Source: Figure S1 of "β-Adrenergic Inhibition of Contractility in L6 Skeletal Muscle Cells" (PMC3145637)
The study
The authors use cultured cells, mainly the rat skeletal muscle line L6, to study cell shape and attachment to the dish when extracellular calcium is removed, and test what β-adrenergic signalling does in this setting. In low serum, L6 myoblasts fuse into long multinucleated myotubes.

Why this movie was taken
It shows the calcium-removal treatment on its own, with no adrenergic drug; a companion movie has the β-agonist isoprenaline added. On day seven of differentiation the culture medium was removed and the myotubes were exposed to EDTA, a calcium chelator, for 20 min. Single panel, greyscale transmitted-light view of unlabelled cells; no fluorescent marker. Pictures were taken every 30 s. The file has 129 frames but only about 55 distinct ones, so many repeat; there is no printed clock, and the exact time of the first and last frames is unsure. A scale bar is at bottom right, but its label is hard to read (possibly 200 µm).

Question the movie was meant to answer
What, if anything, happens to the shape of the myotubes and their coverage of the dish during EDTA exposure?

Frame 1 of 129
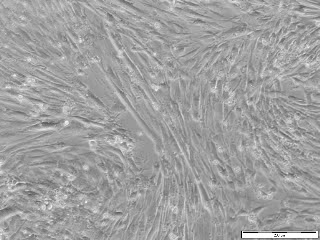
This is a seven-day differentiated L6 culture, in which low serum has driven myoblasts to line up and fuse into long multinucleated myotubes, usually with some unfused cells left among them. Myotubes hold their stretched form because actomyosin tension inside is balanced by anchorage outside: integrins grip matrix on the dish, and cadherins join neighbouring cells. Both depend on extracellular divalent cations. Cadherin ectodomains need calcium to stay rigid and bind, while integrins need divalent ions, chiefly magnesium or manganese, which EDTA also chelates. EDTA therefore tests whether the anchors can still resist the cells' own pull; if they fail, the myotubes should shorten, round up and expose the dish.

For now the balance holds. The cells form a nearly confluent sheet of flat, elongated cells, aligned in bundles whose direction changes from one domain to the next, as expected when spindle-shaped cells align with their neighbours. Long, straight myotubes run beside a few smooth gaps, probably bare dish, so those gaps precede any visible retraction. Scattered round, refractile cells, some in clusters, are probably loosely attached or dying cells common in aged cultures, though very early EDTA rounding cannot be excluded, because the exact start time is uncertain.

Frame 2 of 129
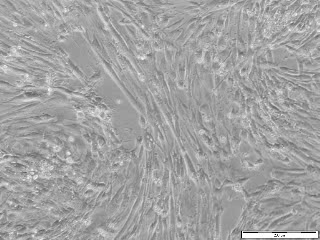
The sheet has already begun to part on both sides of the long myotube. The whole view has shifted together, so the dish or stage was probably moved, perhaps during the medium change. Allowing for that common shift, the long myotube, the central cells and the interior of the left mass stay where they were, while the cells bordering the main gap on its left have drawn outward and the right-hand bundle has moved the opposite way, each by roughly 15 µm if the scale bar is 200 µm. Cells drawing apart this unevenly cannot be explained by a moved dish; they are pulling on anchors that no longer hold everywhere.

The existing gap beside the long myotube is therefore truly wider, and borders in the adjoining bundle are sharper, partly perhaps because the focus is better. The large bare area near the lower edge lay largely outside the earlier view, so it cannot be counted as newly opened. Chelation is probably weakening cadherin and integrin bonds first at free margins, where tension from the interior is not balanced by neighbours. The myotubes themselves remain long and aligned.

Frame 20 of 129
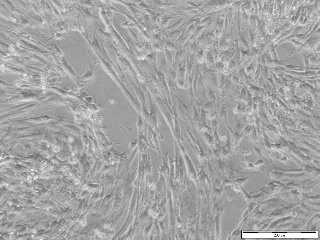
The cells keep losing their grip on one another and on the dish at several separate places. The mass of cells left of the long myotube has drawn away while that myotube stays almost in place, widening the gap between them. The right-hand bundle slides the opposite way, up to about half as far, so the sheet is being pulled apart from both sides at once. Below the myotube's lower end, the bundle has split into strands with new spaces between them, and a gap near the upper right is larger and clearer. This uneven parting rules out a simple stage shift.

Chelation has probably weakened cadherin and integrin bonds until existing actomyosin tension exceeds what they can hold. The left margin moves about 25 µm, if the scale bar is 200 µm, while cells deep in the mass hardly move; only one fresh picture falls in this interval, so its true speed is unknown. Thin processes still bridge some spaces, probably tethers at surviving attachments. The main myotubes remain long and straight, so their stronger anchors still hold: margins and neighbour contacts yield first, without general rounding.

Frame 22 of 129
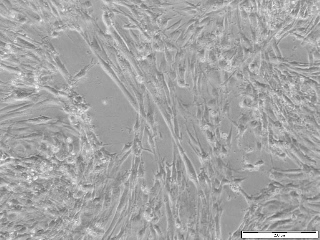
The tissue keeps giving way, and cells are now being hauled off the dish as connected groups. The cell mass left of the long myotube has retreated further, widening the gap, while the myotube and the borders of the lower-right gap stay almost still. Its free edge moves most and cells deeper inside hardly move, so the mass is shortening toward its interior. Cells within it stay together as they slide, suggesting that in this region grip on the dish is failing sooner than cohesion between neighbours, which refines my earlier emphasis on neighbour contacts.

Below the myotube, the bundle swings toward the retreating mass and its strands fan apart, opening more bare dish. To the right, cells draw the opposite way and spaces between them widen. Pre-existing actomyosin tension, less resisted as chelation weakens integrins, probably drives this; EDTA need not trigger new contraction. A thin cell still spans the main gap, probably held by residual attachments.

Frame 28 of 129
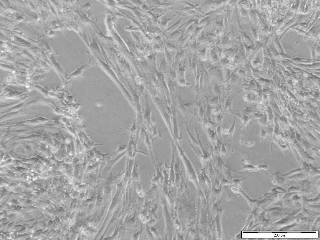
The right-hand bundle, which has been retreating alongside the left mass, now breaks from the cells below it, with anchored cells left behind while the rest pull off as a connected mass. The bundle draws further from the central cells, at its fastest pace so far, and the cells beneath its lower edge begin to draw the other way, so the spaces between them merge into one larger bare area. A small refractile pair barely moves, and a few cells and a thin strand, possibly a retraction fibre, remain in the new opening. Anchorage strength therefore differs from cell to cell, and tension probably shifts onto the remaining attachments as others fail.

The left mass also retreats further, and the strands below the long myotube swing after it. The myotube's lower end is dragged slightly that way, but it stays long and straight. A shorter parallel cell on its other side, probably another myotube, does not: its upper end has come free and draws down toward its still anchored lower end, so the straight cell bows near the top. The thin cell still spans the main gap, its outer end carried along with the retreating edge, so that contact still bears load despite chelation.

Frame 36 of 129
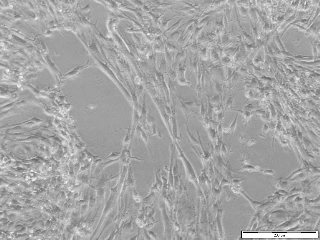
The left mass is still shortening toward its interior and pulling its attached neighbours with it. Its free edge retreats across the main gap while a refractile cluster deeper inside hardly moves, so the cells between are packed closer. Probably chelation keeps weakening substrate grip while actomyosin tension remains. The knot of cells below the long myotube is dragged the same way, stretching the strands that join them and enlarging the space toward the central myotube. The thin bridging cell shifts with the edge yet stays linked to the long myotube, and the myotube's side bends slightly toward the gap where the bridge joins it. That contact therefore transmits force, so some junctions survive EDTA.

On the right, retreat has slowed to about half its previous pace and well below that of the left margin, but the refractile pair now parts: one cell stays put while its partner is drawn outward, still joined by a thin strand. Both long myotubes remain stretched, and the parallel cell beside the left one bows further as its upper end draws down. Because its anchors yield at different times from those of its neighbours, the sheet comes apart region by region.

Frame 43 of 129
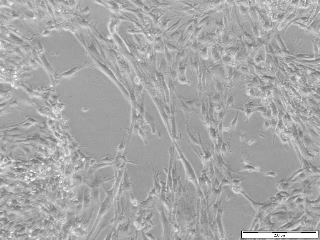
The left mass keeps shortening inward, and its pull is carried into neighbours that have not let go. Its free edge retreats again with a fine straight fibre projecting from it over the bare dish. The fibre's tip lies about as far back as the edge itself since the fibre was last clear, so this is a process carried along or slipping with the margin, not one held firmly at its tip. The knot of cells below the long myotube is hauled toward the mass and downward, so the strand linking it to the myotube lengthens and the myotube's lower end bends slightly that way. The thin bridging cell is also drawn out at its outer end but holds at both ends. These loaded links show that some adhesion persists despite chelation.

On the right, retreat is now slight, but the strand joining the separating refractile pair is no longer visible and the outer cell looks shorter and more compact. Its tether has probably broken or been retracted, letting cortical tension round the cell. The long myotubes still do not round up; so far, the surrounding sheet loses more coverage than they lose length.

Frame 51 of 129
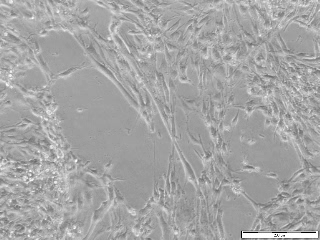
The overloaded link between the long myotube and the knot of cells below it has failed, and both sides recoil. The knot drops down toward the left mass, its upper process reduced to a stub and its supporting strands bent and bunched. The myotube's lower end, no longer dragged sideways, straightens and swings toward the central myotube, carrying its attached cells with it. Recoil in opposite directions shows that the strand was under tension; whether a junction, the strand itself or an anchor at its end gave way cannot be seen.

The spaces on either side merge into one large bare area, crossed by a fine fibre, probably a retraction fibre. The left edge retreats at about its recent pace, while the right side hardly changes in the same interval. This contrast makes the break a real local event: individual tethers release suddenly, although the sheet as a whole retreats gradually. The thin bridging cell still holds at both ends, so adhesion remains uneven.

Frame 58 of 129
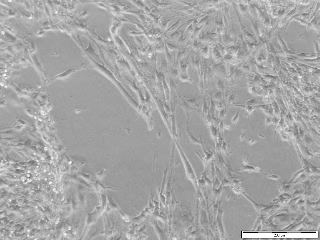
The long myotube's freed lower end is now consolidating. With its link to the knot gone, the tip draws up slightly and becomes smooth and blunt, and the fine fibres that ran from its side to a small remnant on the dish are no longer visible while the remnant stays put. The last peripheral attachments there have probably detached or been retracted, letting cortical tension smooth the end. This is a small shortening at one tip, as the shaft remains long and stretched.

The left mass continues to shorten inward, carrying the knot with it, and the cells along the lower margin of the bare area also draw downward, so coverage is being lost from several sides. The long fine fibre beside them is fainter and seems shorter at its upper end. The thin bridging cell still joins both sides as its outer end is pulled away. The right side hardly changes, perhaps because tension there has largely relaxed or its remaining anchors are stronger.

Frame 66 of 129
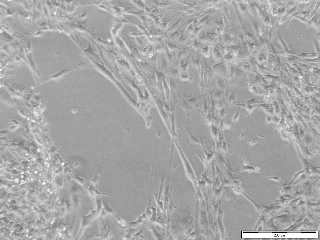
The left mass is now slipping as a whole as well as shortening inward. The refractile cluster deep inside it, which earlier hardly moved while the edge closed in, now shifts outward about as far as the free edge, so its anchors have probably yielded too and this part of the mass is sliding without much further compression. More round, bright cells show among its members, suggesting that the cells are rounding or piling up as they lose spread area, though a focus change as the mass thickens or lifts could add to this.

The knot is hauled along with the mass, and cells at the lower margin are drawn down and sideways. The thin bridging cell stretches again yet keeps both contacts, so some load-bearing adhesion persists despite EDTA. The long myotube's freed tip narrows and shifts only slightly. Its shaft, the central myotube and the right side barely change, so retreat stays strongly regional, and coverage falls more than myotube length.

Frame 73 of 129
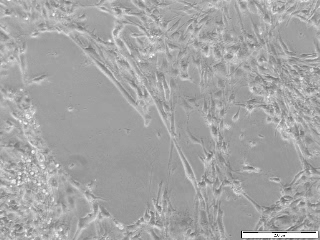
The last bridge across the main gap has failed: the thin cell has lost its contact with the long myotube and recoiled toward the left mass, where it is now a short stub still attached at its outer end. Its load-bearing junction or process probably gave way as EDTA kept weakening adhesion and the retreating mass kept pulling. Which part broke cannot be seen, because the release falls between two distinct images.

Both ends of the broken link respond. The long myotube's side, which had been drawn slowly toward the gap at the contact, springs back by about 5 µm if the scale bar is 200 µm, while its shaft farther down hardly moves. The bridge was therefore bending the myotube, whose anchors were strong enough to resist it. The slender cell at the stub's outer attachment swings back and straightens, its lower end moving most, as expected if the bridge had been pulling it inward. The nearby upper edge of the mass retreats farther than the refractile cluster deep inside it, so shortening continues alongside the slipping. Losing the bridge may have helped, but ongoing retreat could explain this too. The knot and lower margin are drawn away slightly, and the right side barely changes.

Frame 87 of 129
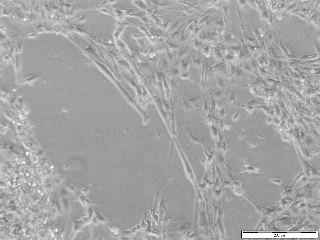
The left mass keeps sliding outward, now almost as a unit: bright round cells inside it and at its free edge shift by nearly the same distance. This interval therefore adds coverage loss mainly by slipping, with little further compression. Cohesion between its cells still outlasts their grip on the dish. The slender cell travels with the mass and carries the recoiled stub along.

Two small bodies in the bare area drift the same way by a similar amount, while other specks farther across the gap stay fixed. The lower one was left as the edge withdrew; the upper one, a bright particle, already lay in the original gap and has followed the retreating mass since the first pictures. They are probably still tied to the mass by threads or a matrix film too thin to see, although a local current moving loose fragments is possible.

The knot and lower margin are drawn down and sideways, and the pointed cells there lower their tips as fine fibres beside them fade, probably detaching or being retracted. Both long myotubes remain stretched, but cells wedged between them draw back from the left one's tip into a ruffled clump, leaving that tip bare. The right side barely moves, so anchorage there still withstands EDTA.

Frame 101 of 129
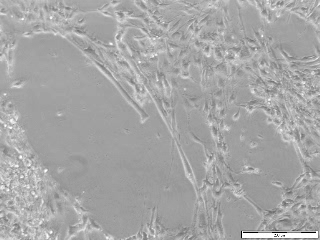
The left mass is still sliding off the dish as one sheet. Bright cells inside it and on its free edge shift outward by nearly the same amount, so coverage falls mainly by slipping, with cell-cell cohesion still outlasting substrate grip. The two remnants in the bared area keep pace while specks farther away stay put. That steady following favours hidden threads or a matrix film over a stray current, and the lower remnant also blurs, perhaps as it lifts off the dish.

The former bridging cell moves farther than the mass and contracts from a pointed stub to a compact body, probably because its free end has little left to resist cortical tension. The slender cell's lower end draws up, and their contact now looks narrowed or lost.

Pointed cells on the lower margin sink markedly as their tips withdraw, and a faint fibre near the central myotube fades, leaving a tiny fragment. The long myotube's tip shortens slightly, but both shafts and most of the right side still hold.

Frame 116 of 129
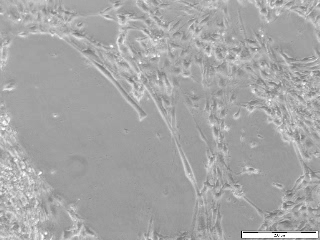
The left mass is still pulling off the dish as a cohesive sheet, and its tethered neighbours follow. Bright cells at its free edge and inside it shift outward by similar amounts, but its upper edge travels somewhat farther, so some shortening again accompanies the slipping. The lower remnant keeps pace with the nearby edge and looks more compact, as if a hidden thread were drawing it in; because it also looks loose, drift remains possible. The former bridging cell keeps retreating, and the slender cell's lower end draws up again.

Along the lower margin, the pointed cells withdraw further and the cells linking them to the knot leave the view, baring more dish.

Right of the central myotube, a curved thin cell snaps straight. The fine thread that held its bend is gone from its former line, and the cell now lies along a direct path between the cell above and the cluster below. It has probably lost the small anchors along its side and been drawn taut between its two ends, a local release of the same kind as the earlier tether failures, this time with both end links surviving. Both long myotubes stay extended, the left one's tip retreating only slightly, and the right side hardly changes.

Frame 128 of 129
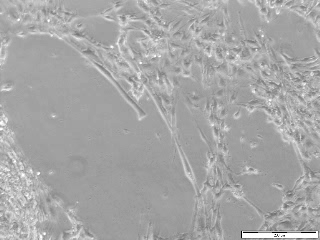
The left mass is still sliding off the dish as a cohesive sheet. Only one fresh picture falls in this interval, so the bare area gained is small, though retreat per picture is also well below that of the opening pictures. Bright cells at its edge and inside it move outward by similar small amounts, and the former bridging cell and both remnants follow. The pointed cells on the lower margin withdraw their tips further, so chelation still leaves actomyosin tension poorly resisted there.

Right of the central myotube, the thin cell stays straight, still in line with the faint process from the cell above and without any recoil, so that link probably still holds.

Both long myotubes remain extended and the right side hardly moves. Over the movie, then, the sheet exposed to EDTA without added drug is stripped from much of the dish through retraction, sliding and tether failure, without rounding these two myotubes, although the left one's freed tip has drawn back and a shorter parallel cell beside it has bowed and shortened. The anchors of the two long myotubes probably tolerate chelation better, or bear less load, than the sheet's.

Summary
Myotubes and their neighbours stay spread because integrin anchors and cadherin contacts resist actomyosin tension; EDTA removes the divalent ions both adhesions use. Only 18 truly different pictures are present, the rest being repeats. At 30 s each they span 8.5 min; spread evenly over the stated 20 min they are about 70 s apart. Times are given as that range, and uneven jumps suggest irregular spacing. At first the aligned sheet nearly covers the dish (frame 1). Parting begins on both sides by frame 2 and is fastest in the first pictures, with wide gaps by frames 20–28 (1–5 min). The left mass shortens inward and drags linked neighbours. An overloaded strand below the long myotube has failed by frame 51 (3.5–8 min), with recoil on both sides, and the thin cell bridging the main gap has let go by frame 73 (5–12 min), when the myotube it had been bending springs back. From about frame 66 the mass also slips outward, still cohesive, ever more slowly until frame 128 (8.5–20 min). Actomyosin tension against failing anchors probably drives this. Two long myotubes stay extended, and the right side retreats early, then largely holds.

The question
EDTA exposure is followed by major loss of coverage, whereas shape changes differ between cells. Frames 1, 28, 51, 87 and 128 show a nearly continuous sheet replaced by bare dish over about a third of the view as cells compact, slide and withdraw processes. The two long myotubes that can be followed do not round up; one loses side attachments and its freed tip blunts and draws back modestly (frames 51–128). A shorter parallel cell beside it, probably a myotube, bows and shortens as its upper end comes free (frames 13–128). The answer is clear for coverage in this field and only partial for myotube shape: unlabelled cells in the dense mass cannot be separated into myotubes and unfused cells, and part of the mass leaves view. In the companion movie, with isoprenaline, the sheet stays closed and cells barely move, so this retreat is not inevitable under EDTA. That field is different and starts without a comparable gap, and neither movie lacks EDTA, so one pair cannot settle cause.

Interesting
What supplies the force is open. Resting tension could simply be unmasked, or adhesion loss could raise contractility: in HeLa cells, EDTA-induced rounding depends on the kinase ROCK, and the authors propose that losing adhesions triggers cortical contraction (PMC10165398). The quiet isoprenaline companion fits a contractile step that β-adrenergic signalling restrains, but stronger adhesion would fit too. Blocking ROCK or myosin II during EDTA, and measuring traction, would separate them.

The left mass slides as one sheet although cadherins need calcium (frames 66–128). Residual junctions, fusion between cells or shared matrix could hold it together. The cohesion is clear, its cause is not. Staining cadherin and fibronectin, or restoring magnesium or calcium separately, would help distinguish them.

Two long myotubes outlast neighbouring cells (frames 28–128). They may have stronger or more mature anchors, or bear less load along their axis. The difference is clear, but two cells are few. Staining myosin heavy chain, vinculin and integrin, then measuring detachment of many cells, would test it.

Two small bodies on bare dish follow the mass while other specks stay put, one of them from the first pictures (frames 2–128) though it already lay in the original gap. Hidden threads or a peeling matrix film could link them, which would mean failure partly between matrix and dish. Confidence is low, since drift is possible. Live fluorescent fibronectin and membrane dye would show any link.

